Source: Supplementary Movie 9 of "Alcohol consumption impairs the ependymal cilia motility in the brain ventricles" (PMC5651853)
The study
The authors film motile ependymal cilia in fresh sagittal brain slices, sort them into types by beating frequency and beating angle, and test ethanol, either added to mouse slices or given to rats by oral gavage.

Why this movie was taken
The printed label reads "LV_Type I_EtOH", i.e. type I cilia of the lateral ventricle, ethanol condition. The supplement's Movie 9 legend instead describes type II cilia from a water-treated control rat, so the legend and file disagree; the label best fits the series from Wistar rats gavaged with 95% ethanol (6 g per kg), but a mouse slice in 0.25% ethanol cannot be excluded. Single panel, live differential interference contrast, 60x oil objective, 37 °C; no stain, so grey levels report no marker. Stated capture is 200 frames per second (200 frames, about 1 s); the printed clock runs 00:00 to 00:31, units not given, and does not obviously match. No scale bar.

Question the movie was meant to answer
How do lateral ventricle ependymal cilia beat, in frequency and angle, in the ethanol condition?

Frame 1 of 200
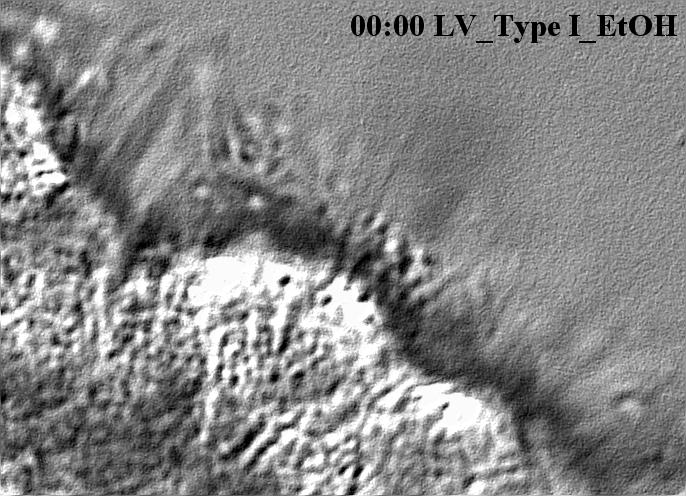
Ependymal cells line the wall of the lateral ventricle, and each multiciliated cell carries a tuft of motile cilia into the cerebrospinal fluid. In such cilia, ATP-driven dynein arms slide the doublet microtubules of a 9+2 axoneme past one another, and because that sliding is restrained and switched between sides, it becomes bending. The repeated strokes move fluid along the ventricle wall. Beat frequency reflects how fast the dynein cycle runs, while beat angle reflects how far each cilium bends, so ethanol could alter either one, directly or through signalling in the cell; in another study, brief ethanol exposure of rat brain slices did not significantly change ependymal beat frequency (PMC3626944). The movie probes cilia labelled type I, most likely from an ethanol-gavaged rat: the label matches the style of the paper's lateral ventricle control and ethanol series, whereas the mouse-slice movies examined are labelled differently.

At this moment the cut wall keeps a continuous border with the ventricle: granular tissue bulges into the lumen in rounded domes separated by a notch, and fine, roughly parallel cilia fan out from the notch and its flanks into the smooth fluid. The tufts are long and still attached, so the motile apparatus looks structurally preserved. Neighbouring tufts lean differently, which could mean different stroke phases or simply differently tilted surfaces. A single frame cannot show whether they are beating, so neither frequency nor angle, nor any ethanol effect, can be judged yet.

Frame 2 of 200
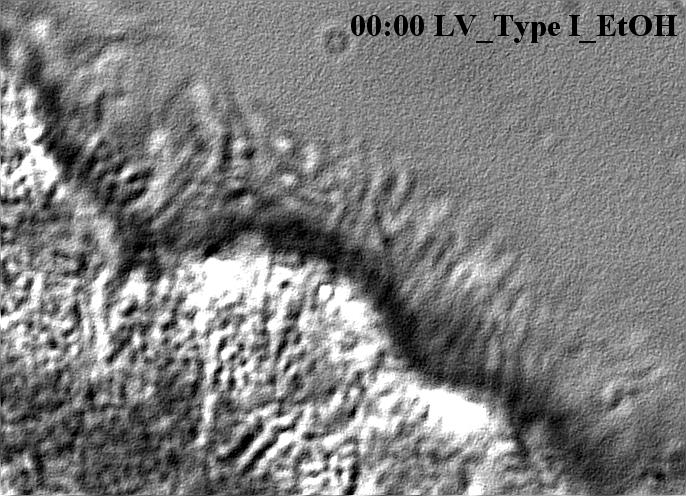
The ependymal cilia are beating: between these two frames the tufts reposition along the whole wall while the border of the domes stays in place, so the movement belongs to the cilia rather than to slice drift. On the shoulder of the right-hand dome, cilia that were a compact, knobbly row, probably bent over or seen nearly end-on, now reach out into the fluid as long, slanted shafts. Near the notch the opposite happens, and the straight parallel fan gives way to shorter, broken strands. The different leans noted earlier were therefore at least partly differences in stroke phase, not only in surface tilt.

Such a large change in one frame, about 5 ms if the stated capture rate holds, implies fast dynein-driven bending; ependymal cilia in other studies beat at tens of hertz. Ethanol has not stopped these cilia, but two positions cannot give frequency, full angle or stroke direction, nor show whether ethanol slowed them.

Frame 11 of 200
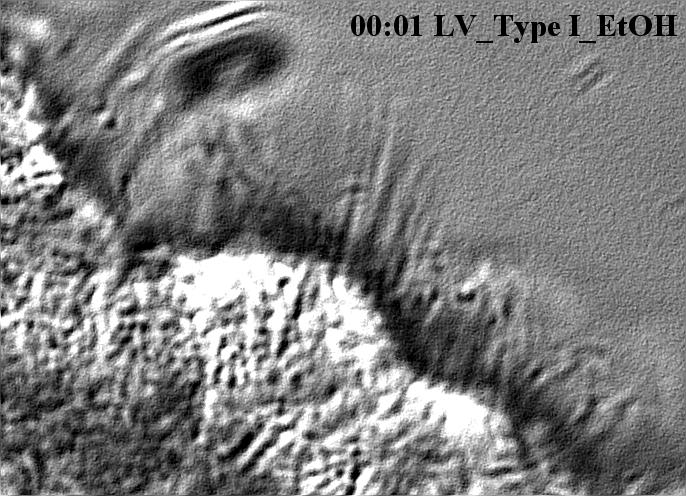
The ependymal cilia keep beating along the wall. On the dome's shoulder, shafts repeatedly stand long and straight, then look shorter and broken before extending again, while the cell border holds its position. This repetition supports reversible dynein-driven bending rather than a single displacement. By the notch, filaments alternate with clusters of dots, probably cilia tilting through the focal plane, so apparent length is a poor guide to beat angle.

A large rounded body, probably a loose cell or debris, enters the fluid above the notch, goes out of view and is visible again now, if it is the same body. Small particles also change position. Ciliary flow could carry them, but bulk flow could too.

Such jumps are hard to fit into 5 ms steps, so my earlier timing may be wrong: the clock advances one unit in roughly six or seven frames. With wider spacing, whole strokes could fall between frames, so frequency and any ethanol effect remain unresolved.

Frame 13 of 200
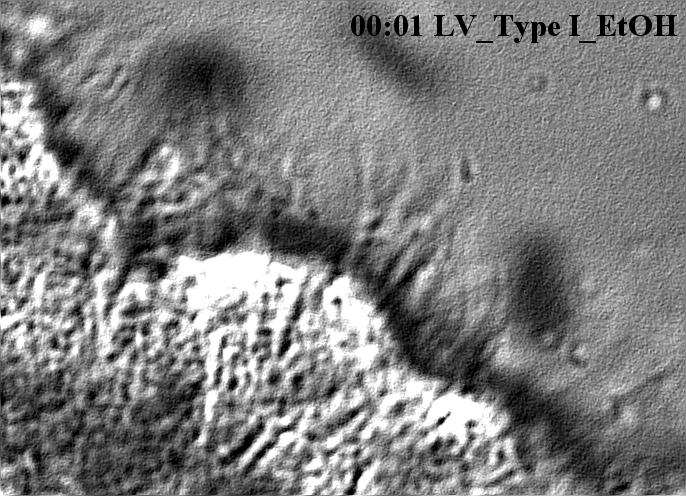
Neighbouring ciliary tufts keep beating out of step. As the notch cilia spread into a long, slanted fan, those on the dome's shoulder draw into a compact, knobbly row. One frame later the shoulder cilia extend again, leaning away from the notch, while the notch cilia shorten into loops and dots. Each tuft is therefore probably at a different point in its dynein-driven cycle. A metachronal wave, in which hydrodynamic coupling staggers neighbouring strokes, could do this, but sampling this coarse cannot show a travelling wave.

The large body above the notch is gone in one frame, and then several blurred bodies lie in the lumen, one just off the shoulder. This weakens my idea of a single returning body: several loose cells or pieces of debris are more likely passing at different depths. Ciliary flow probably helps move them, though none can be tracked to give flow direction. The cilia remain vigorous in the ethanol condition, but frequency and angle are still unmeasured.

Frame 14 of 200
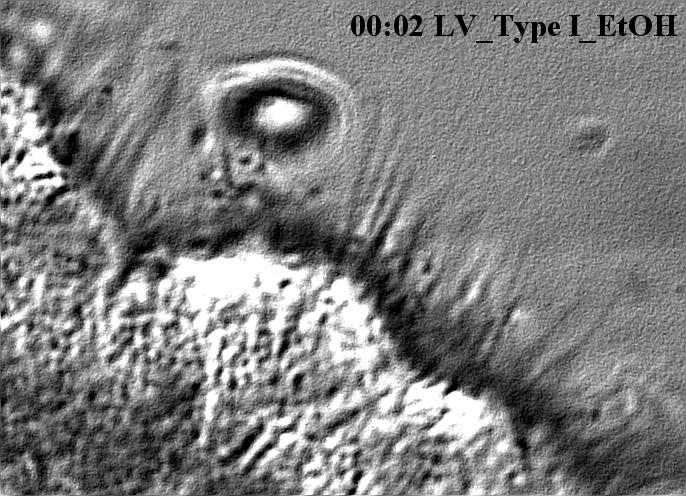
The ependymal cilia on both sides of the notch are now extended at the same time. The notch tuft, a tangle of loops and dots one frame earlier, stands as long, parallel shafts on the left flank, while the dome's shoulder still carries straight cilia, now sharper and more upright near its crest. The tufts therefore do not simply alternate, which weakens the fixed offset my last note could imply. Their phase relation may drift because each tuft runs at its own rate, or it may only appear to drift because strokes are sampled too sparsely.

The blurred bodies are gone, and a rounded, refractile one, probably a loose blood cell, sits above the dome with small granules beneath it. If it is one of them, it moved about its own diameter in one frame. Over 5 ms, that would exceed a millimetre per second for a blood-cell-sized body, faster than ciliary flow usually reported near ependyma, so wider frame spacing or a different body is likelier.

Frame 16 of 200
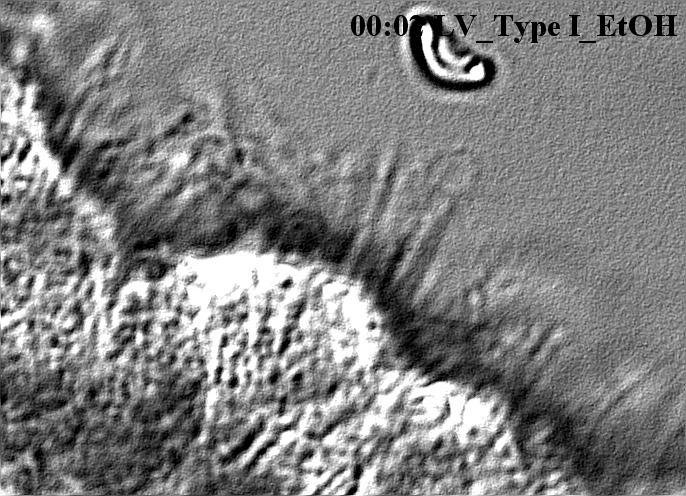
The shoulder cilia swing away from the notch and back while the notch tuft stays extended, then folds, so the two groups fall out of step again. On the shoulder, the upright shafts first become a row of curved, wavy cilia leaning down the slope; one frame later those near the crest stand straight again, while cilia farther down look short and broken. Curved shafts fit dynein sliding being active along only part of the axoneme, as in a recovery stroke, but the stroke direction is still unknown. The notch fan sharpens, then collapses into loops and dots, probably as cilia leave the focal plane.

The rounded body vanishes and a sharp, cup-shaped one appears farther out in the lumen. That shape suggests a red blood cell, probably released by slicing, which supports my blood-cell guess without proving it is the same cell. If it is about 6 µm across, the cilia are roughly 8 µm long, typical for ependyma. Ethanol's effect remains unjudged.

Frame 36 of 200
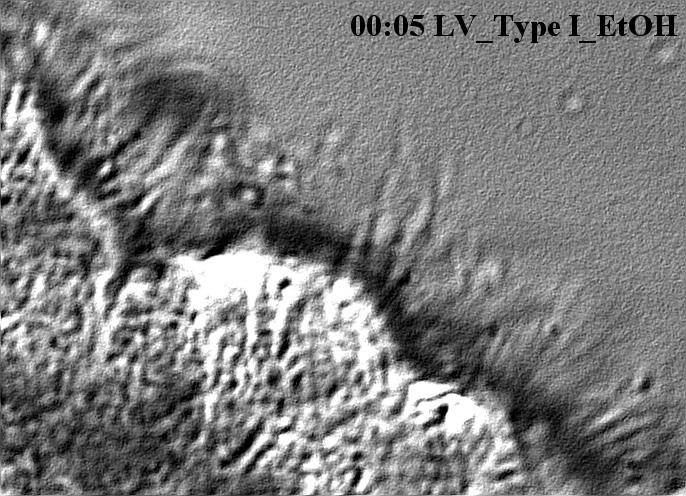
The ependymal cilia keep cycling without visible fatigue, and bending now shows more clearly in the shafts. The notch tuft goes from loops and dots to a long straight fan, then to a bundle of curved shafts, then to a straight but fainter fan. Shoulder cilia bend down the slope and return upright, some now wavy along their length. Straight and curved states fit dynein sliding switching along the axoneme, but I cannot tell power stroke from recovery stroke.

The cup-shaped cell is swept out of view, and blurred bodies come and go, one now dark among the notch cilia tips. Small rings and dots recur over the top of the dome, once as a compact, almost regular array, but their number and exact place change from stroke to stroke. That supports my reading of dots as tilting cilia, here seen nearly end-on each time they pass through the focal plane, although a granule caught between tufts could contribute to one of the rings.

Ethanol has not abolished motility here; without a control and reliable timing, slowing or a reduced angle remains possible.

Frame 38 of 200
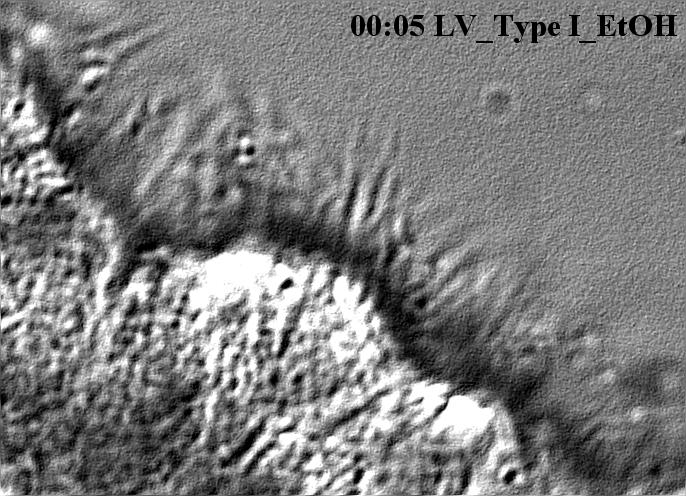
The ependymal cilia complete part of another beat cycle, and tufts only a short way apart along the wall are again in different phases. The notch cilia first sharpen into straight, parallel shafts, then fade into soft streaks and short segments, probably because the stroke carries them out of the focal plane. Over the same two steps, cilia near the dome's crest stay long and fairly upright and those partway down the slope become clear, slanted shafts, while the lowest ones lose their outlines. Dynein-driven bending therefore continues in every group. The groups could be staggered by hydrodynamic coupling or simply be beating independently, and sampling this sparse cannot separate the two.

The dark body over the notch has gone. The ring-like spot also leaves its place near the crest, and a sharp spot now sits farther out, so my idea of a trapped granule weakens: it may be loosely held debris pushed by the strokes, or changing cilium tips. Ethanol's effect on frequency or angle remains unresolved.

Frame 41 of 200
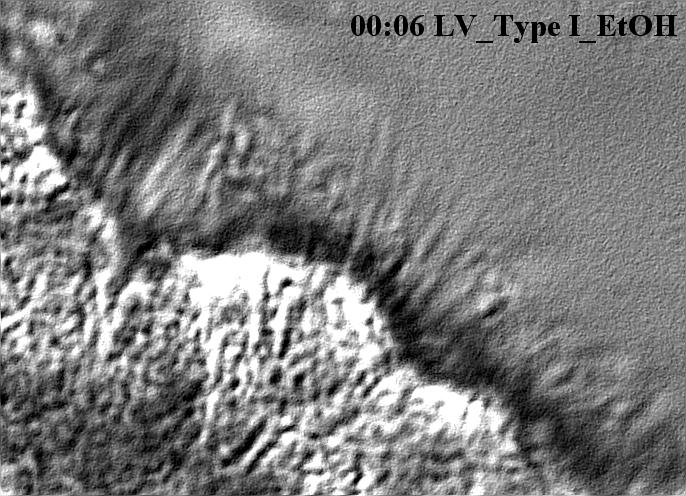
The crest cilia bend and recover within two frames while the notch tuft takes longer to reappear, so neighbouring tufts again run through different phases. Near the crest, long upright shafts become a row of shorter, curved cilia leaning down the slope, then stand straight and sharp again before softening. In the notch, cilia first show as low, slanted strands near the wall, then almost disappear except for sharp shafts on the left flank, and finally return as a long parallel fan. They probably swept out of the focal plane and back, since the wall barely shifts.

At 5 ms per frame, a full cycle in two frames would mean about 100 Hz, implausibly fast for ependyma. A cilium can also pass upright twice per cycle, once in each stroke, so this may be half a cycle, near 50 Hz. Cilia alone therefore do not rule out the stated rate, though the bodies in the fluid, different in every frame, still favour wider spacing. Ethanol leaves bending and recovery intact; any slowing remains unmeasured.

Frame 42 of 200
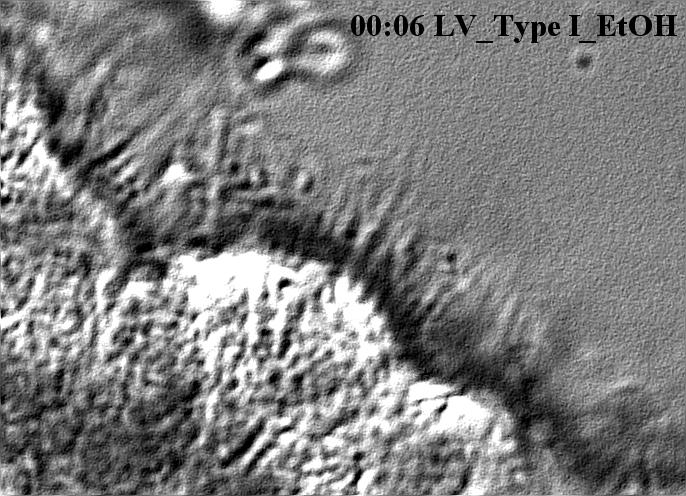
The notch cilia leave their extended posture within one frame, while most shoulder cilia remain outstretched, so dynein-driven bending is again at different phases in neighbouring tufts. The long parallel notch fan breaks into short slanted shafts on the left flank and a mixture of crosswise strands and dots over the dome, where one cilium or bundle still stands nearly upright. Mixed orientations within so small a stretch suggest that even adjacent cilia are not all bending together, although overlapping cilia at different depths could look the same. Shafts lower on the shoulder become clearer, probably by swinging into focus.

Paired refractile bodies, perhaps loose blood cells, now lie just beyond the notch cilia, where there was only a soft haze. This pair may have come into focus rather than travelled far. Even so, distinct bodies in the fluid have so far rarely, if ever, been recognisable from one frame to the next, whereas in the paper's mouse-slice movies about half of them are found close by one frame later. Either flow here is much faster or, more likely, the frames are more widely spaced than 5 ms. Ethanol's effect on frequency or angle remains unresolved.

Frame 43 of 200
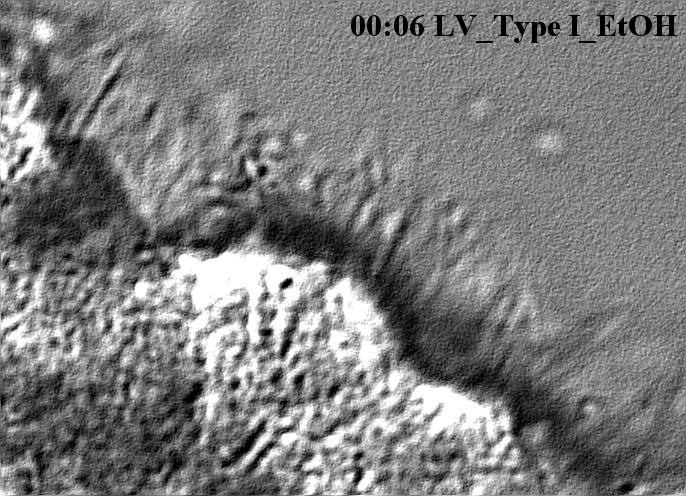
The notch cilia redirect while the tissue beneath them also changes appearance. On the left flank, low slanted strands give way to a few steep, straight shafts. Over the dome, the nearly upright strand is replaced by curled segments and dots, while most shoulder cilia stay extended. Dynein-driven bending probably explains much of this, but the left flank now looks like a smooth, dark-shaded bulge reaching further into the lumen, while the dome beside it holds still. The steeper shafts may therefore partly reflect a tilted or displaced base, and I would not read a beat angle from them.

My earlier use of a steady wall to attribute all movement to cilia now needs a local exception. A loose cell or tissue flap pressed over the flank, or local movement through focus, could explain the bulge; true cell swelling is unlikely within one frame. The paired bodies are gone, and only blurred spots lie farther out. Motility persists, with ethanol's effect unresolved.

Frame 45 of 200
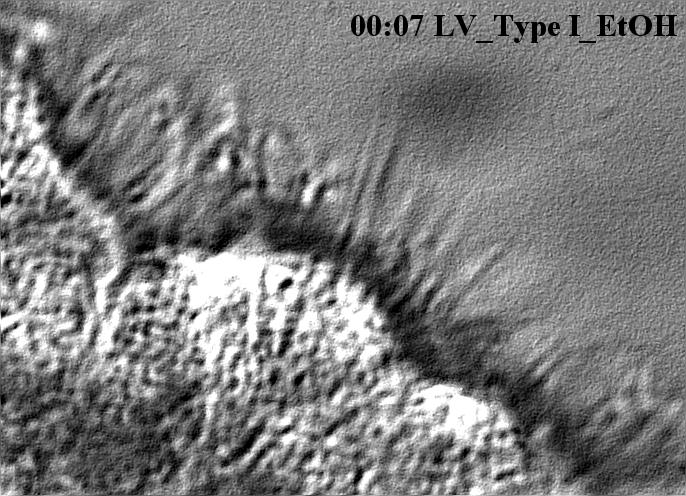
The ependymal cells' own border has held still, and only their cilia are cycling. The smooth bulge over the left flank disappears within one frame, and the same granular tissue and bright cell edge return beneath it. That supports a loose cell or tissue fragment passing over the flank, and argues against a displaced base or swelling. A large, sharp-edged body lies beyond the notch one frame later and could be that fragment, though one sighting cannot link them.

The left-flank cilia go from steep shafts to faint parallel streaks, then to curved, looped strands. Near the crest, short leaning strands give way to long, nearly straight shafts, so neighbouring tufts are again bending at different phases. Such loops probably combine axonemal bending with overlap of cilia at different depths. A dark, defocused body in the lumen then appears paler and nearer the crest; if it is the same one, it moved and changed depth. Motility remains robust, but ethanol's effect is still unmeasured.

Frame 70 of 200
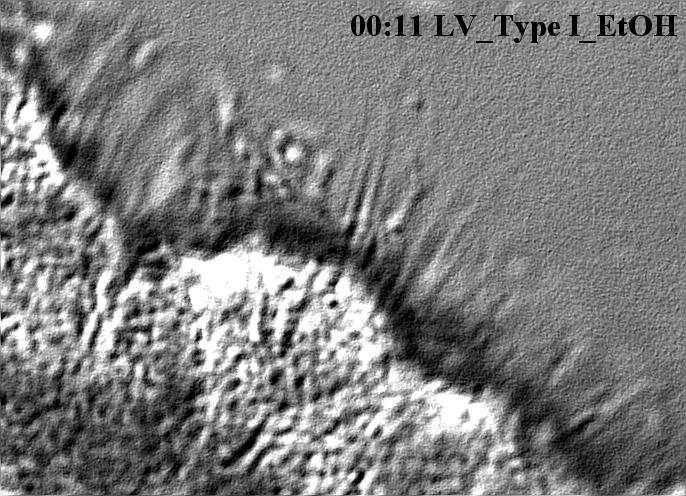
The ependymal cilia keep cycling through bent and extended postures, with no progressive loss of motion. Near the dome's crest, long shafts fold into a compact, knobbly row, reappear as short upright cilia, become wavy, then stand long and straight again. The notch cilia keep alternating between faint streaks, loops and dots, and the left-flank cilia sharpen into paired shafts at times when the notch tuft is indistinct. Because the cell border stays in place, repeated dynein-driven bending remains the best explanation, and neighbouring tufts still keep no obvious fixed phase.

A cluster of rings and dots recurs on the notch side of the dome, probably cilia pointing toward or away from the viewer, though debris held between tufts is possible. A refractile body and blurred ones pass through the lumen, which is nearly clear by the end, so they seem to be passing material rather than accumulating detachment of the wall. Motility is sustained in the ethanol condition, but its frequency and angle still cannot be compared with a control.

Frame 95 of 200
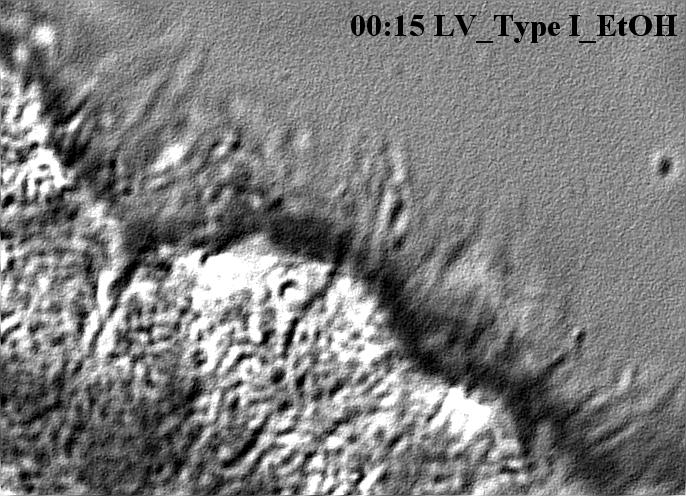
The ependymal cilia are still beating, and rings and dots keep re-forming on the dome's notch side, as a compact cluster, then a looser group, and at the end within a dense mix of short segments and dots. They give way to shafts in between, so cilia briefly pointing along the viewing axis are likelier than debris held in one place. On the left flank, blurred cilia sharpen into thick straight shafts, soften into long slanted streaks, curve, and shorten again. Over the dome, one strand briefly shows a sharp hook near its base. Such a bend fits a recovery stroke, with dynein sliding producing curvature low on the axoneme, although two overlapping cilia could mimic it. The crest cilia meanwhile alternate between long upright shafts and shorter, leaning or wavy ones.

Blurred bodies pass through the lumen again, and for a single frame two smooth, elongated discs lie against each other, almost certainly red blood cells seen edge-on. The printed clock could be slowed playback time, so it is weaker evidence for wide frame spacing than cells that appear in one frame only. Motility persists with no visible decline, but ethanol's effect on frequency or angle remains unmeasured.

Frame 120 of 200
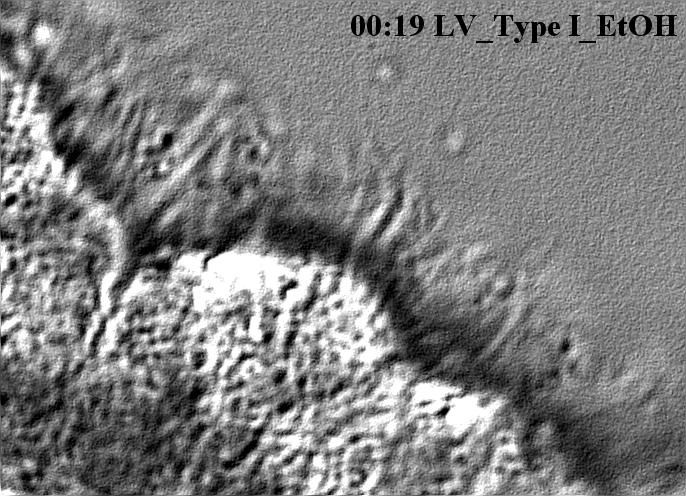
The ependymal cilia keep beating, and in the notch tuft part of each stroke seems to run toward or away from the viewer. There, short segments and dots give way to slanted shafts, fade, return as long shafts and an upright bundle, break into dots again, and end as long slanted shafts flanked by clusters of dots. Rings and dots also continue to alternate with shafts on the dome's notch side. Their repeated return favours cilia seen end-on, although debris held among them remains possible. A beat plane tilted this way would make any angle measured in this tuft too small.

The crest cilia, seen more nearly side-on, extend into a long upright fan, fold into a knobbly row, then rise again as short, leaning shafts. Farther down the slope, a shaft now arcs along its length, fitting dynein-driven bending. A single smooth, elongated disc crosses the lumen in one frame, probably another red blood cell seen edge-on. The cell border holds still. Motility persists, but ethanol's effect on frequency or angle remains unmeasured.

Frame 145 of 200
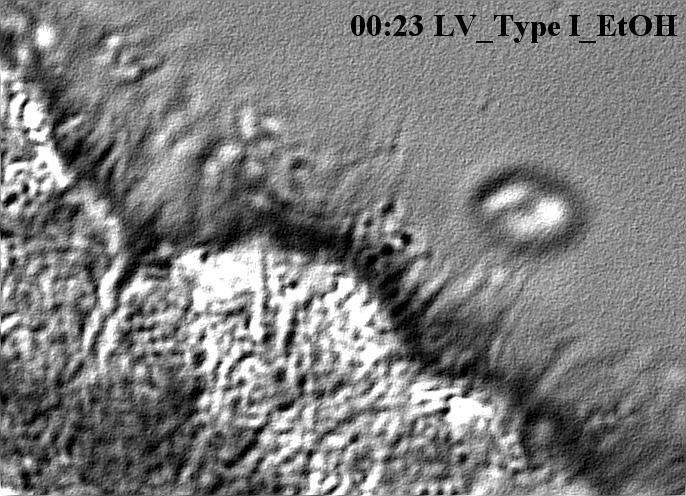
The ependymal cilia keep beating, and the crest cilia now look less purely side-on than I suggested. They stand as a long upright fan, fold into a compact row, rise as thin straight shafts, then fold again into a knot of dots while cilia just down the slope stay slanted. Those dots probably mean that folded cilia point partly toward or away from the viewer, so angles measured at the crest could also be too small. In the notch, short segments give way to long parallel shafts on the left flank, then to faint streaks, and later to chains of rings and dots over the dome, which again favours cilia seen end-on over trapped debris.

A smooth oval body with two bright lobes now lies off the shoulder, probably a defocused blood cell; the earlier "paired bodies" may likewise have been one cell. The cell border holds still. Motility persists, with ethanol's effect still unmeasured.

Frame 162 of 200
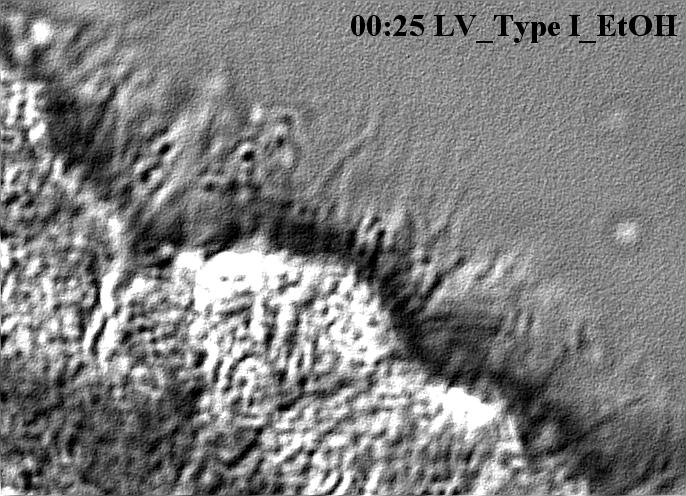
The ependymal cilia keep beating, and individual axonemes now show more of their bending. Over the dome, between notch and crest, one fairly isolated cilium ends up long and gently S-shaped. Opposite curvatures along one shaft fit dynein sliding switched at different levels of the axoneme, as when a new bend forms before the previous one reaches the tip, but a single view cannot show that bend travelling, and two overlapping cilia could mimic it.

Crest cilia go from a knot of dots to a tall upright fan, shorten and lean, gather into dots again, then rise as short wavy shafts. Notch cilia meanwhile pass through arched and long slanted shafts before dotted chains return. At one point a straight strand from the notch lies low over the dome, hinting at a wide swing, though that cilium cannot be followed upright.

The defocused oval body is followed, two frames on, by a sharp, two-lobed disc just above the dome, close to the cilia tips. Its thin waist fits the biconcave profile of a red blood cell, perhaps the same one now in focus. It is gone one frame later, and by the end only small spots remain in the lumen. Motility persists, but ethanol's effect is still unmeasured.

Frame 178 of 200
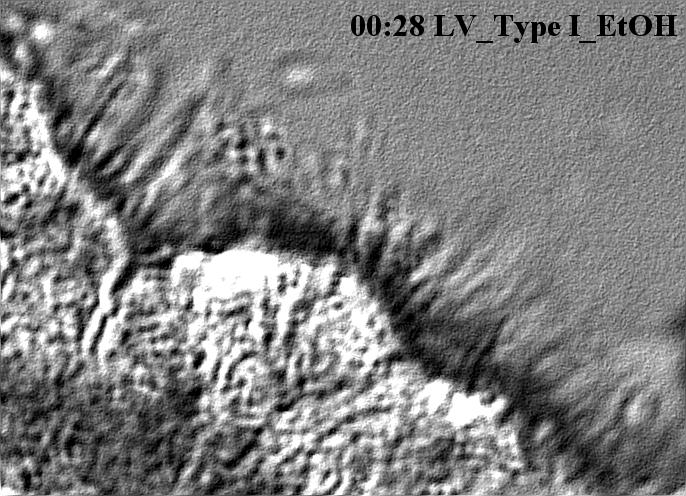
The ependymal cilia keep beating, and neighbours on the left flank now look well coordinated. The notch and left-flank cilia go from short segments to slanted shafts, then a long, gently arched one, break into dots and dashes, and end as an evenly spaced fan of parallel shafts. Such a fan suggests that nearby cilia share an orientation and a similar phase, which qualifies my earlier view that adjacent cilia bend separately. In other ependyma, aligned basal bodies and hydrodynamic coupling produce this order.

Over the dome, rings and dots recur nearer the surface, then farther out as a compact, almost regular array. Their spacing and shifting distance favour end-on cilia over trapped debris. Crest cilia rise tall, lean down the slope, then shorten again, while the cell border holds still. The S-shaped cilium cannot be followed, so bend propagation stays unconfirmed. Blurred bodies again pass through the lumen. Motility persists, but ethanol's effect on frequency or angle is still unmeasured.

